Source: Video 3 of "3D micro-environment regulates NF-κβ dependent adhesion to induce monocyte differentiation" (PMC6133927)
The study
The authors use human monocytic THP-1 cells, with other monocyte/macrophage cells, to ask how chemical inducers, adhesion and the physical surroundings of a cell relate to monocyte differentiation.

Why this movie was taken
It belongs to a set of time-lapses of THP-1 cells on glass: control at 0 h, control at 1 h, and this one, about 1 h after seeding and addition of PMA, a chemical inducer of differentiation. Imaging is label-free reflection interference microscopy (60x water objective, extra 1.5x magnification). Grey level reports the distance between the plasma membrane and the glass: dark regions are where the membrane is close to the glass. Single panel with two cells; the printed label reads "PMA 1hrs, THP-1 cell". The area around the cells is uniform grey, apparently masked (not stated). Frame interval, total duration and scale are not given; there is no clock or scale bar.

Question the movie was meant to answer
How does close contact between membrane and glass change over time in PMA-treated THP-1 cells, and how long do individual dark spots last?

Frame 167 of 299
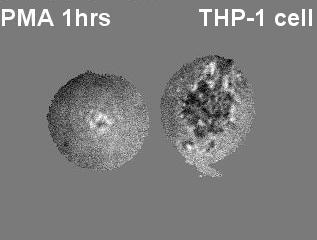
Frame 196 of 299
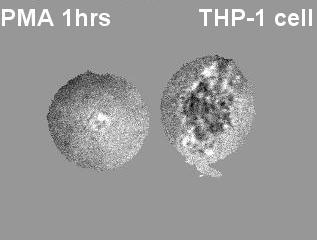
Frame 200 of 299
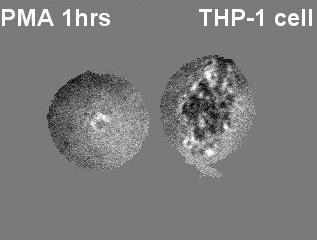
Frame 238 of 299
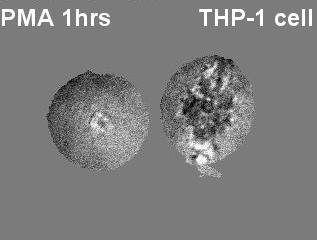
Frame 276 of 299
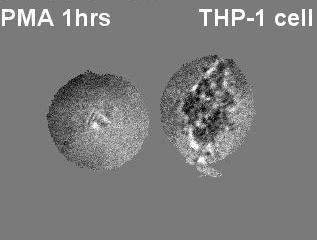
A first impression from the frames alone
One site beside the process alternates bright and dark repeatedly, as a membrane sweeping through interference orders would. Seen: a compact bright spot (frames 196-205) gives way to small dark points (213). A bright patch with a dark dot in it follows (222), then two very dark spots below a broad bright band (230), then a bright spot between dark ones (238-239). The bright spot then stays to the end, while the rest of this cell and the neighbour change far less. Known: interference grey level is periodic in height, so a steep moving surface can run bright-dark-bright without touching the glass. Inference: a bleb, vacuole or dome moved there by pressure or cortical contraction, perhaps arrested after frame 247. The darkest spots in this cell may therefore not be contacts, which matters for any dark-spot lifetime measurement. The alternative is real rapid binding and release at the process base.

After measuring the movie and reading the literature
Moving membrane bump mimics brief dark contacts
In one event in one stimulated monocyte, a patch of membrane about 2-3 micrometres wide beside the cell's tail produced dark and bright rings that spread outward within about 25 frames, as expected if a bump changed its distance from the glass, so some of its brief dark spots need not be true contacts.

The direction, height and cause of this event could not be established; it rests on one event in one cell. What is seen is clear. The membrane near the tail of the adherent PMA-treated cell is quiet until about frame 205. Then a patch 14-16 pixels wide, about 2-3 micrometres by an estimated pixel size of ~0.17 micrometres (inference), goes dark, bright, dark, bright in roughly 25 frames and stays bright almost to the end. Its temporal SD rises from 0.11-0.14 to 0.58, while the rest of the cell stays at 0.16 and the neighbour at 0.06. Flicker and repeated frames do not explain this.

The informative feature is spatial. A bright patch acquires a dark centre, which opens into a broken dark ring with a bright core. All four bands arrive later at larger radius, though the first only weakly. By an automatic test, this is the only one of 8 large-swing bursts in the movie with outward order. In the THP-1 controls 3 of 106 bursts pass, and in the RAW movies 0 of 11. The three control cases look irregular, without nested rings.

Grey level is periodic in height, so a bump that steadily changes height makes rings from its apex. The better monotonic model beats touchdown-and-lift in all 12 fits, but leaves at least 19% of the variance, and ascent beats descent in 4 of the 12. Oscillation fitted only somewhat worse (0.70), and fronts just right of the site move inward. I therefore support ordered height change at this site (about 70%) and leave the direction open. Bleb, vacuole, contraction and tail pulling are untested.

Consequence: some contact-dark pixels here are probably not contacts. The W ring spot reaches the darkest 3% of the contact zone, so a grey threshold could accept it. But it lasts about 0.7 s if the movie spans the 30 s of Fig. 4d, below the plotted PMA dwell times, and the paper's inset lies at the central zone. The published dwell-time result is not overturned.

The parts of the paper that I read do not mention the event or fringe order; Fig. S4a could not be opened. The ambiguity itself is established: work from the laboratory credited with the microscopy limits analysis to about the first 100 nm for this reason. What remains new is one example in this cell type.

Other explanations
1. Touchdown at the centre, brief contact, then the centre lifts leaving a ring of contact (about 15%). For: ring spots are as dark as parts of the contact zone. Against: worse than the better monotonic model in 12 of 12 fits; the earlier outward dark band at 213-217 is unexplained, though that band's order is weak (rho 0.23).

2. Rapid real binding and release at the process base (about 5%). For: darkness like contact; no adhesion marker exists for this cell, so it is not directly tested. Against: successive outward order with similar half-cycles.

3. Dome oscillating about one height, or another non-monotonic path (about 10%). For: fit 0.70, not far below monotonic (0.75-0.80), and inward fronts just right of the site. Against: fringes should contract on the return stroke, and none of the four bands at the centre does.

4. Vacuole, macropinosome or another refractive body crossing near the membrane. Not excluded and not separately weighted: it could itself give rings. The DIC panel shows a round inclusion on the right of this cell, away from the event, and a thin process at the bottom, but it is one still image from before the event.

5. Display or processing artefact (under 2%). Against: neighbour and rest of the cell stay flat in the same frames; no duplicated frames; clipping affects only bright tops.

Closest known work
Nearest, PMC10787898 (opened): same objective, 1.5x magnification and camera model, 546 nm light, from the laboratory thanked for RIM in the source paper. It states that intensity rises with height to ~100 nm and then oscillates, and restricts analysis to first-branch regions. Same: the very ambiguity raised here. Differs: HeLa de-adhesion, no ring event in the passages read. Left as new: only one example of a seconds-scale ring sweep in a PMA-treated THP-1 cell.

PMC8918985 (opened): same method in keratocyte sheets; poorly attached cells show fringes; height conversion limited to 0-100 nm. Differs: sheet scale.

PMC6992375 (opened): confocal IRM of gliding bacteria; concentric fringes of a lens specimen, minima at z = N lambda/2n, ~90 nm basal changes, low contrast between orders in wide-field. Differs: organism and confocal mode.

PMC4361759 (opened): T-lymphocyte microvilli, ~67 nm vertical fluctuation in 1 s by TIRF before adhesion. Differs: smaller structures, no multi-order sweep.

PMC3989058 (not opened, search abstract only): bleb review, pressure-driven protrusions.

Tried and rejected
Large-swing count: finds the site but also many pixels in both THP-1 controls, so alternation alone is not special. Loose lag-based ring search: 17 outward and 18 inward windows here, 44/40 and 36/31 in the THP-1 controls; non-specific. Strict burst test: detects the visible event; a first count of overlapping windows overstated its strength, so distinct bursts are now given; it also passes 3 THP-1 control bursts, inspected in a check. Longest bright plateau: rejected, because the neighbour cell's centre gives the maximum, 119 frames. 'Darkest spots in this cell': rejected. Earlier 65% lean to descent: withdrawn after the wide-bound fits.

